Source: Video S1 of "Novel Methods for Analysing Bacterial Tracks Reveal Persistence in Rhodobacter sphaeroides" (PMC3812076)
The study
The authors develop and test automated methods for analysing the tracks of bacteria filmed under a microscope, using simulated tracks and real recordings of Rhodobacter sphaeroides and Escherichia coli (wildtype, non-motile and non-chemotactic strains of each).

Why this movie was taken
It is a short example of the raw footage, before any tracking, of wildtype R. sphaeroides (strain WS8N), a bacterium with a single flagellum. Cells are in homogeneous motility buffer in a tunnel slide, with no chemical gradient described. Single panel, greyscale phase contrast, no fluorescent marker. The focus is in the bulk fluid, away from both glass surfaces, and cells can enter or leave the focal plane. The paper says that fixed image artefacts, such as dust on the lens or impurities on the coverslip, can be present in such videos and are subtracted before tracking. Imaging was at 50 frames per second, 640 by 480 pixels; whether the clip keeps every recorded frame is not stated. No clock or scale bar is visible in the frames supplied.

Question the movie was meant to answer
What does the raw footage look like, and how do individual wildtype cells in the field behave over time?

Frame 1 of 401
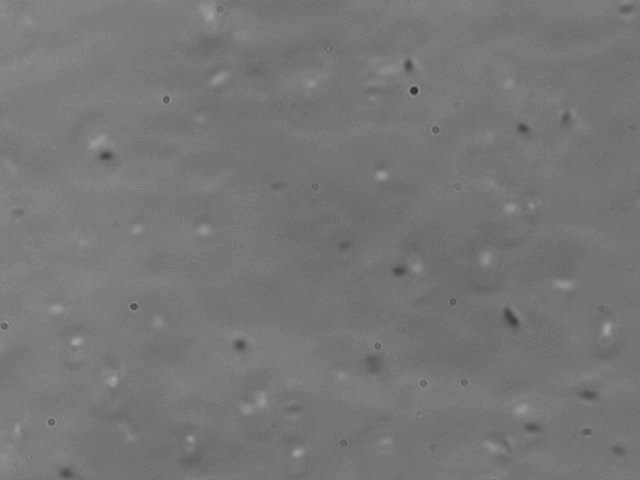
Each Rhodobacter sphaeroides cell here is a free-swimming rod driven by one flagellum, too thin to see in phase contrast. Other work shows that proton flow through the membrane powers its motor, which turns in one direction and stops intermittently instead of reversing. While the motor runs, the helical filament pushes the cell forward. When phosphorylated CheY proteins halt it, the filament relaxes into a coil and the body is reoriented, partly by Brownian rotation, before the next run. With no gradient described, nothing should bias these stops, so the movie samples spontaneous swimming: who runs, who stops, and how headings change.

At this moment the population is dispersed through the fluid as scattered cells, with no obvious clustering or shared orientation. Dark, compact or short-rod bodies are probably cells near focus, while many blurred bright ones probably lie at other depths, so the cells occupy a volume and can swim out of view. Apparent length also depends on tilt. The small, sharply ringed dots are probably fixed dirt in the optics; staying put while cells move would support that. One frame cannot separate running cells from stopped or non-motile ones; displacement in the coming frames must do so.

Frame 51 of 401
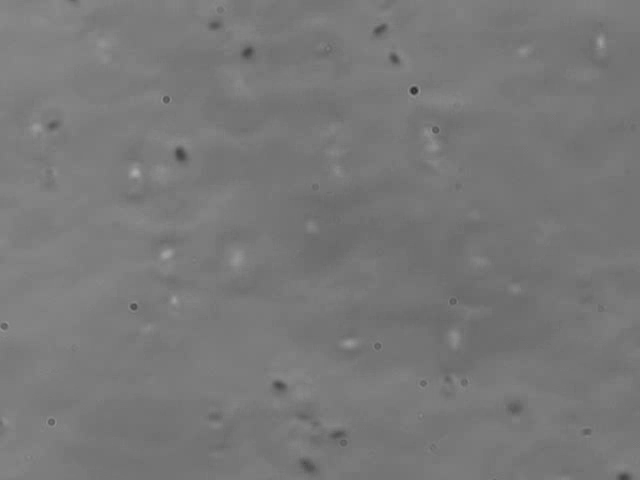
Two swimmers end their runs here, while most cells do not swim at all. One bright cell runs almost straight down from the upper edge into the close-up region and halts abruptly near frame 30; after that it moves little more than its neighbours. Another rises through the same region, sharpens into a dark body by about frame 42, then scarcely moves. Motor stops fit both, because neither fades as it slows. Other runners keep going: a dark cell crosses the close-up region on a nearly straight path, and a bright one near the centre runs in focus, then fades, probably by leaving the focal plane.

Most remaining cells hold nearly the same neighbour arrangement, drifting together one way and partly back, which points to weak fluid flow plus Brownian jitter. Among them a dark rod near the upper edge holds its axis steadily from frame 20 to about 48, then begins turning in place by tens of degrees per frame. That is too fast for jitter, so its motor is probably turning without producing thrust.

The complete rearrangement between frames 1 and 2 probably reflects a footage break, so cells cannot be matched across it. The ringed dots stayed fixed, supporting dirt. My earlier "free-swimming" applied too broadly.

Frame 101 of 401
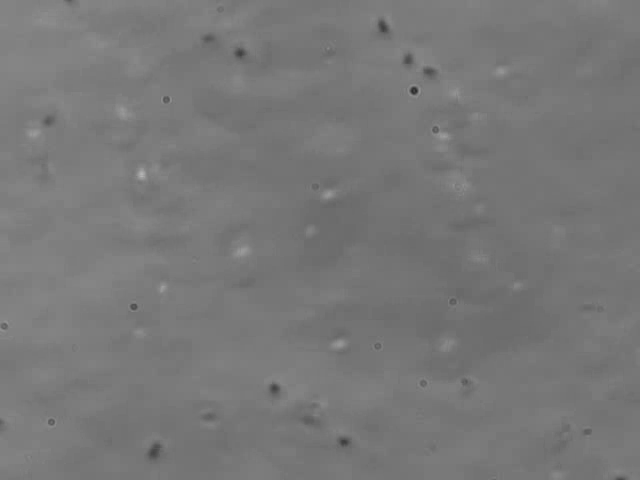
Both cells that stopped in the last interval swim again, completing run, stop, run. The bright one holds its place until about frame 65, then accelerates and crosses the left edge by about frame 86, about as fast as it arrived but on a very different heading. Its pause lasted about 35 frames, or 0.7 s if none were dropped. The dark one stays near its stopping place, shifts a short way back, then runs toward the upper left from about frame 85, turning bright as it leaves focus. Near the centre a third cell swims in from below, barely moves from about frame 80 to 94, then leaves at a steep angle to its old path. Halting, reorienting and restarting on a new heading fits all three, and with no gradient described these switches are probably spontaneous.

Speeds differ too: a focused cell near the lower margin runs at under half the restarted bright cell's projected speed, then slows. Another runner turns from dark to bright as it probably leaves focus, so brightness tracks depth, not cell type.

Most others only jitter, but a dark cell at lower right creeps along while its body flips through large angles from frame to frame around 60 to 80, as if its motor were turning with little useful thrust.

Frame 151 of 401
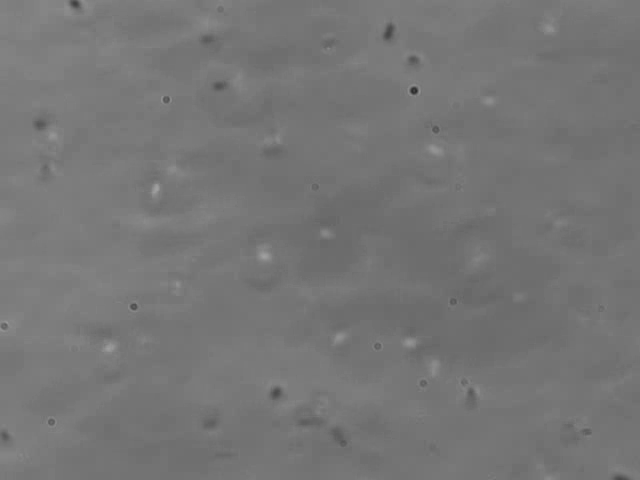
The central cell from the last note stops a second time, so one cell repeats the run-and-stop cycle. It runs toward its upper-left neighbours until about frame 118, turning from bright to dark as it crosses the focal plane, then nearly halts from about 122 to 137. Because it stays dark and compact, a motor stop fits better than a turn into depth. From about 138 to 145 it makes a short hop on a different heading, then halts again, a brief restart.

The fastest runner, which came in from the upper edge and crossed focus as a dark body, fades and slows right of centre near frames 119 to 126. A cell reappearing there, probably the same one, then swims almost straight toward the lower centre, about a right angle from the first heading. The slower cell near the lower margin bends from leftward to upward and keeps running, turning bright, at about a quarter of that projected speed. Motor speed, filament shape or travel in depth could explain the gap.

The dark rod near the upper edge is almost still from about frame 105 to 121, then turns steadily in one direction, about one revolution every eight frames (6 per second at 50 frames per second), without swimming away. Its motor therefore probably works, but its filament may be short, broken or misshapen. Other non-runners creep in different directions, as weak flow and Brownian motion would produce.

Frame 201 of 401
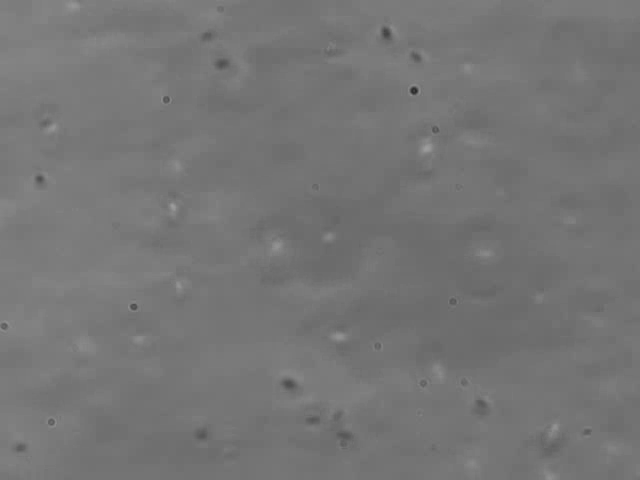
The central cell starts a third run, and three others swim while most cells stay put. After its second pause, the central cell sets off near frame 153 and heads toward the top of the field, bending gradually, speeding up and then appearing to slow before it vanishes after frame 174. The bend fits rotational diffusion during a run; the uneven speed could reflect its motor or travel in depth, and its disappearance probably a loss of focus. The fast runner from the last note continues to the lower edge by about frame 175. One cell leaves at the upper right by about 176, and another speeds up right of the lower centre, turns from bright to dark as it crosses focus and leaves the right edge by about 184.

Several cells that do not travel are nevertheless turning too fast for Brownian rotation. Near the lower right a bright rod swings from one side through upright to the other within three frames, repeatedly, almost in place. The bright close-up cell shrinks to a dot and lengthens again within a few frames, and the dark rod near the upper edge keeps spinning until about frame 180. Neighbouring rods of similar length turn only a few degrees per frame. Motors driving short or misshapen filaments would explain bodies that turn without swimming; truly passive cells remain ambiguous between a paused motor and a missing flagellum.

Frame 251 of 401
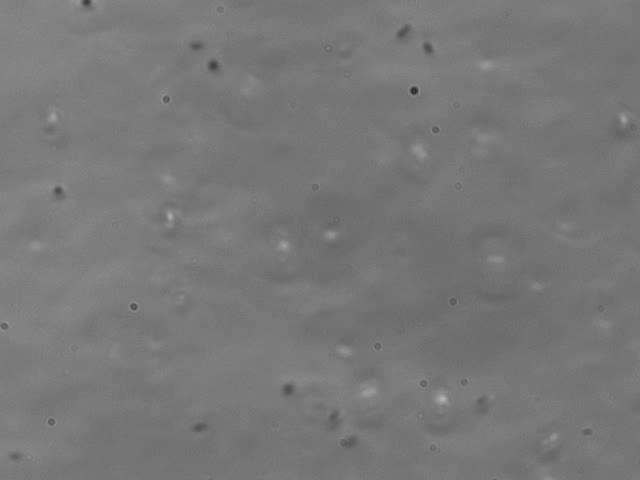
Two swimmers stop here, and one begins to move again. A bright cell comes in from the lower right and swims toward the upper left in a roughly straight line, then scarcely advances after about frame 245. It stays bright, so a motor stop fits better than a turn into depth, and its body lengthens sideways as it slows, an early sign of reorientation. No restart is visible yet. At the left edge another bright cell swims in by frame 232, holds nearly still from about 235 to 243, then shifts up and left by 250, perhaps a restart. At the lower right, one fast swimmer runs toward the right edge between about frames 203 and 221, passing from bright to dark as it crosses focus.

Most others do not travel, yet some are clearly driven. The lower-right rod cycles from compact spot to long rod to blur about every five frames, and the dark rod near the upper edge turns steadily by about 45 degrees per frame from about frame 225 while drifting slowly with its neighbour. That shared drift argues against anchorage to the glass; a motor turning a filament that gives little thrust is more likely. Elsewhere cells creep in various directions, consistent with Brownian motion plus weak flow.

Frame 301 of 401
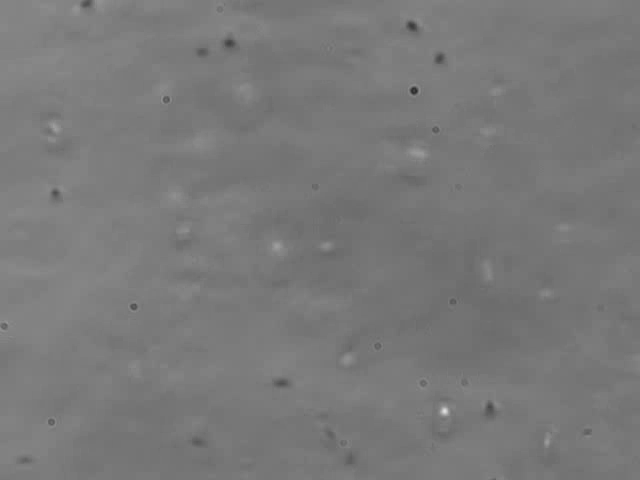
The left-edge cell completes a run, stop, run, the only clear run of this interval. After a second brief pause near frames 250 to 254 it swims upward at a fast, steady rate and is lost near the edge by about frame 266, on a heading far from the one it came in on. The lower-central runner I called stopped fades after frame 259 and is gone by 268, so a turn into depth now competes with a motor stop.

Other cells separate passive turning from driven turning. A bright rod right of centre rotates slowly, by a few degrees per frame, from nearly horizontal to nearly upright with little net travel, as Brownian rotation would allow. A dark cell near the lower centre lengthens from a compact spot into a horizontal rod, as if tipping out of a near end-on pose. In contrast, the dark rod near the upper edge makes about six revolutions in the same interval, always in the same apparent direction, which fits a one-way motor and not thermal motion.

Many cells shift slightly downward, suggesting weak flow, but others deviate. Two dark cells at upper left touch in projection from about frame 265 to 288, then separate, so they show no lasting attachment; they may have passed at different depths.

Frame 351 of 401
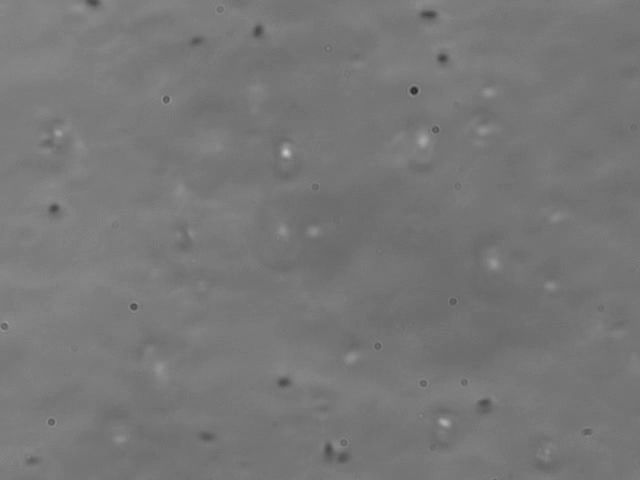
Swimming resumes in a few cells, and one of them stops in view. A cell comes up from below past the central pair from about frame 328, brightening as it nears focus, and halts above the pair near frame 344. It then scarcely moves to 351 while its image shortens from a tilted rod to a compact spot, so it stays visible while its axis tips toward end-on. A motor stop fits, because it brightens instead of fading as it slows. A faster runner enters from the lower right by about frame 321, passes the resident bright cell there near 327 without displacing it much, and fades toward the upper left by about 337. Another, fainter cell swims past the upper dark pair and leaves across the top edge after about frame 342.

The bright rod right of centre stays close to upright for most of the interval, then tilts and shortens toward a spot with only a small shift, as Brownian rotation of a non-running cell could do. The dark rod near the upper edge still turns, but less regularly.

Drift is weak and mixed: a dark cell at left sinks, one at upper left moves right, and the downward shift of the last interval has ended, so it was not a steady flow. The upper-left pair that had overlapped keeps separating, further evidence against attachment, while two lower dark cells close their gap, perhaps by drift or diffusion.

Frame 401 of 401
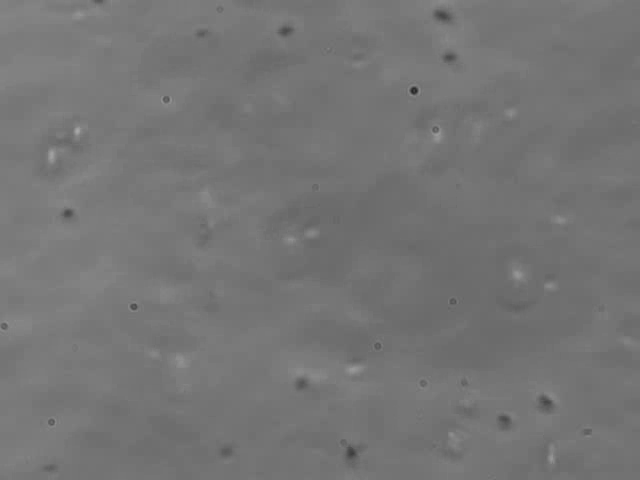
The bright cell above the central pair resumes swimming, completing a stop of about 16 frames (0.3 s if none were dropped). It hardly travels until about frame 360, while its compact image turns into a tilted rod. By frame 368 it has moved up and right, roughly along that rod's axis, and a faint spot farther up by 376 is probably the same cell leaving focus. Motor restart fits this sequence: the body is reoriented while propulsion is off, then the re-formed helix pushes along the new axis.

Four other cells swim. A bright cell near the lower left, almost stationary until about frame 346, speeds up and leaves across the left edge by about 370, probably another restart. A dark one enters from the bottom by about 388 and passes a slow resident, another enters from the left, and a bright one moves downward near it at the lower right, coming into focus by 398 and fading by 401.

The lower-right rod keeps flipping through large angles with little travel around frames 360 to 375, again too fast for Brownian rotation. Most dark cells drift rightward late on, while bright ones shift less, supporting depth-dependent flow. Cells that neither run nor spin remain ambiguous: paused or non-motile.

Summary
Each *Rhodobacter sphaeroides* cell swims with one flagellum, unseen here. Other work shows that its proton-driven motor turns one way and stops intermittently; the filament then coils and the body is reoriented before the next run [PMC9198570]. Assuming 50 frames per second and no dropped frames, the clip lasts about 8 s, with a probable footage break between frames 1 and 2. After it, a minority of cells ran while most crept. One fast cell stopped near frame 30, waited about 35 frames (0.7 s) and swam off the left edge. A central cell paused at about 80-94 and 122-137 and swam away again near 153. A left-edge cell stopped at 235-243 and left by 266, and another paused at about 344-360 (0.3 s). Restarts usually took new headings. Runs were scarcest around 266-318. A few cells spun in place, one at about six revolutions per second, so their motors probably worked without thrust. Probable depth changes ended many sightings. Late drift was mostly rightward. No overall change in population behaviour was evident.

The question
The movie answers partly. It clearly shows the raw footage: low-contrast dark and bright cells at different depths, plus small ringed dots that hold identical positions from frame 1 to 401, as fixed artefacts should. Individual cells run, halt, change heading, spin in place, rotate slowly or drift. The best run-stop-run sequences are at frames 3-86, 33-98, 70-174, 230-266 and 328-376. It does not establish how often cells stop or their true speeds, because cells leave focus, projection shortens paths, and no scale is visible; a few visible pauses of 0.3-0.7 s are not a distribution. Cells that neither ran nor spun may be paused or non-motile.

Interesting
First, most wildtype cells did not travel for seconds, yet not all were inactive. A dark rod near the upper edge turned in one apparent direction for long stretches, with still intervals, and a lower-right and a close-up cell flipped by tens of degrees per frame; passive neighbours changed by only a few degrees. A motor turning a broken, short or misshapen filament is my best guess. I am confident of the spinning, less so of its cause. Flagellar staining, and comparison with the non-motile strain, which should show no such spinning, would test it. Tracks need care: runners leave quickly, so long tracks favour non-runners.

Second, runners differed about fourfold in projected speed around frames 134-151. Motor torque, filament shape or proton-motive force could differ, but travel in depth could contribute much of this. Confidence in a biological difference is moderate to low. Three-dimensional tracking with a labelled filament and a membrane-potential dye would test it.

Third, paused cells restarted on new headings, and the late cell left roughly along its newly turned axis. A review of track analyses concludes that Brownian rotation alone is not enough and that the re-forming filament probably turns the body as the motor restarts [PMC9198570]. These few cells cannot decide, so confidence is low. Angular change during stops could be compared with that of size-matched non-motile cells.

